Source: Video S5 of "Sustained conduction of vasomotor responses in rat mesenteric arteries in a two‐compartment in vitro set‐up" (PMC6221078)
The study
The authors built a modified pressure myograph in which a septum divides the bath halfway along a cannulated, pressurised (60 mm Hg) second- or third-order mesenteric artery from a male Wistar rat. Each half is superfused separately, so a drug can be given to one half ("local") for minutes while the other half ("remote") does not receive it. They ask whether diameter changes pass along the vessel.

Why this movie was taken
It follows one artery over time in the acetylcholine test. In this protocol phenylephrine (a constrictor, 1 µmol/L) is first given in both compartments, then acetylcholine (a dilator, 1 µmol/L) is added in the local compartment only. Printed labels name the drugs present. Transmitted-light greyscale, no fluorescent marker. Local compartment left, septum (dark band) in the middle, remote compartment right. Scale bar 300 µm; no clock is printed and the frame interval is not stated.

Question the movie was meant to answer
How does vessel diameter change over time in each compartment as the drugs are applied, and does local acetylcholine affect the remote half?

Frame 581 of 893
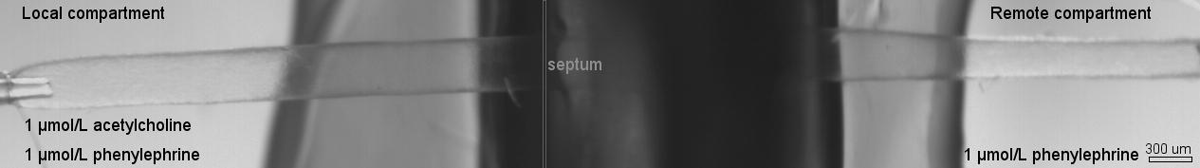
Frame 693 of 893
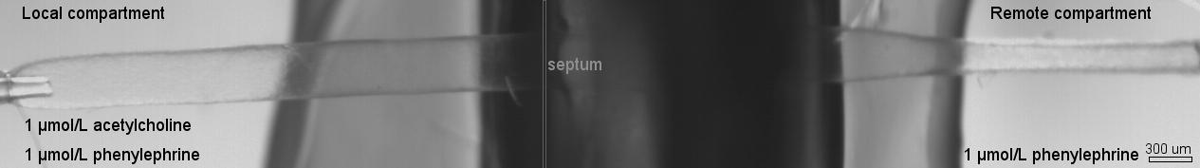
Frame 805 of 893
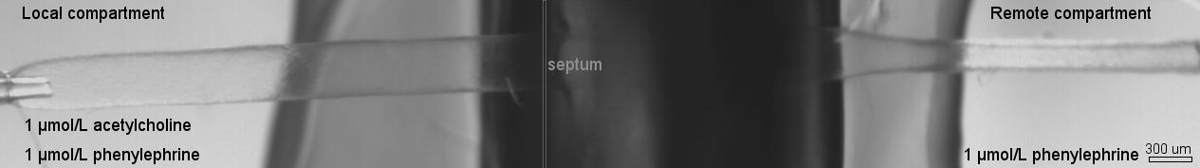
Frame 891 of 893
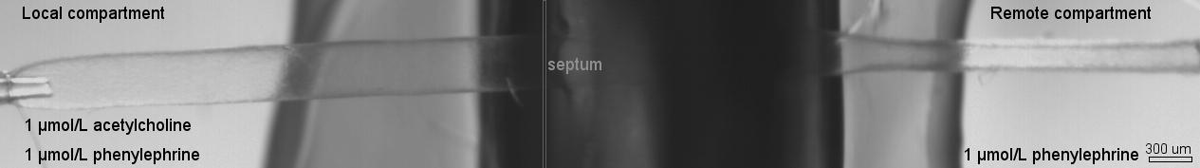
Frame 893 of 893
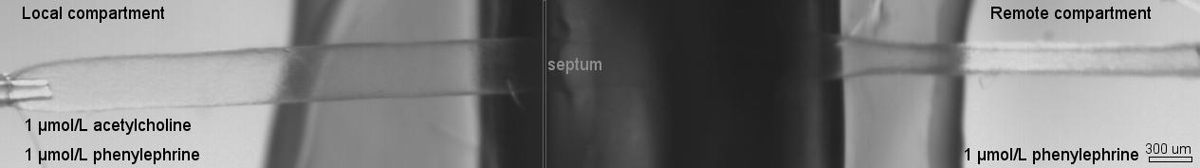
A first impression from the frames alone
Remote dilation collapses from its far end toward the septum while the local half stays fully dilated. Seen: the far stretch peaks near 295 µm at about frame 563 and is back near its preconstricted calibre by frame 693. The stretch 0.7 mm from the septum edge closes later, and the septum edge falls from about 390 to 345 to 295 µm between frames 693 and 891. The local half stays at about 390-404 µm with acetylcholine still labelled. The local dilator stimulus and the remote response therefore come apart in time. Inference: the spreading signal (probably endothelial hyperpolarisation) adapts, while a local-only mechanism such as nitric oxide keeps the local muscle relaxed. A full-calibre local diameter cannot reveal a partial loss of signal, so the remote half may be the more sensitive readout of endothelial adaptation.

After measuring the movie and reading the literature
Remote dilation fades while local dilation stays full
In the one artery filmed, the half given acetylcholine stayed wide open, but the widening that spread to the untreated half faded within about three minutes, as the paper's own supplementary graph also shows.

First the limits: this is one artery and one acetylcholine application. Voltage, calcium, blockers and a remote dye were not recorded, so the cause is untested.

What is seen. With phenylephrine on both sides, acetylcholine was given on one side of the septum. The treated half opened and stayed open: five of five readable columns varied by at most 4.1 µm from frame 641 to the end. The untreated half opened, then closed while the label stayed on. Within about 1 mm of the visible septum edge the closing is a graded retreat: half-decay at frame 627 at 1.12 mm, 657 at 0.91, 733 at 0.63, 863 at 0.15, and the column nearest the edge is still closing at the last frame. Farther out, the last 0.9 mm acts as a block: late onset (539-545, against 529), peak at 563-565, half-decay at 601-613. So the reader's observation holds, but far-to-near order does not extend into that block, and half-times between 0.98 and 1.46 mm scatter. Chamber landmarks are steady, although image motion jumps near the far peak.

What it may mean. A cable model whose source falls to 57-60% keeps predicted local dilation at maximum and gives the broad remote pattern; a shrinking length constant fits slightly better. Local saturation can therefore account for the plateau, and local nitric oxide is not required, though not excluded. Both models fail on the flat, synchronous far transient, and two parameters hit bounds. That transient is what a brief spill into the remote bath might look like. The leak test, fluid level, flow direction and 18βGA sensitivity argue against a spill, but the leak probe was 500 kDa dextran in separate runs. Recovery of remote tone also remains possible.

Repeats. No other movie has acetylcholine. The phenylephrine movie, apparently the same artery, shows far remote constriction that mostly recovers while the local half holds. There the far stretch narrows more than a nearer column, which simple electrotonic decay does not predict and which counts against a purely conducted reading.

The paper. Figure S3 plots this run: local held open, slow narrowing at 2223 µm, transient dilation at 3152 and 4273 µm. The text read does not describe the decline. Nor does the movie contradict the group data: near 2.7 mm this artery ends at roughly 9% of its range, beside a reported mean of about 10% at 5 min. What a 5-min endpoint misses is the larger, earlier peak.

The finding is real but already in the source as data. What is left is the column-by-column retreat in one artery.

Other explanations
1. Length constant shrinks or membrane leak rises, source constant: fits slightly better (rms 13.3 against 14.8), with the same far-stretch failure. About 20%, inside the 60%.
2. Reader's version, nitric oxide holds local dilation while spreading hyperpolarisation adapts: compatible, untested, not required. About 20%, inside the 60%.
3. Transient acetylcholine spill into the remote bath, washing out: for it, the late, flat, synchronous far transient, and far-first clearing is the reader's own refuting pattern; in s004 the far stretch narrows more than a nearer column, also bath-like. Against: dextran leak 0.023%, higher remote fluid level, flow toward the local side, 18βGA reduces the remote response, smooth half-times across the chamber wall. The 500 kDa dextran is an imperfect proxy and no dye was used in this run. About 20%.
4. Remote muscle regains tone against a constant signal: not excluded. About 15%.
5. Imaging or drift artefact: under 2%; Figure S3 shows the same course.

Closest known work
Nearest: PMC6221078 (source, opened), Figure S3, same run. Left as new: only the column-by-column retreat, the flat synchronous far transient, and the remark that a saturated local diameter can hide signal loss; all in one artery.
PMC12162255 (passages opened): mouse cremaster, 200-400 ms acetylcholine pulses, local and conducted dilation both fade in 10-20 s, nitric oxide contributes. Differs: no maintained stimulus.
PMC5215486 (passages opened): rat cremaster, conducted dilation to ATP, K+, acetylcholine; with L-NAME the local dilation to 1 µM ATP became more transient. Differs: other bed and agonist.
PMC4221422 (passages opened): acetylcholine hyperpolarises pressurised rat mesenteric arteries; remote decay not addressed in passages read.
PMC1405751: sought, not available. PMC8861442: search hit only, not opened. The source's references 15 and 16 (stimulation up to 2 min) were not opened.

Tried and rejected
Duplicates, brightness and holder motion: no artefact that makes the decline. A boundary at the chamber wall setting the near pattern: half-times run on across it. Single-source cable model: broad pattern yes, far transient no. Claim that this movie contradicts the group data: dropped. At 2.67 mm from the septum line this artery ends at 157 µm from a 137 µm baseline, roughly 9% of its full range on my outer-wall measure, close to the paper's group mean of about 10% at 2.69 mm; the two measures may be normalised differently. A check stopped at an unreadable local column and a check failed on a missing file; both were redone in a check. Seven literature searches, open papers only, showed no report of a far-to-near retreat under maintained local stimulus.

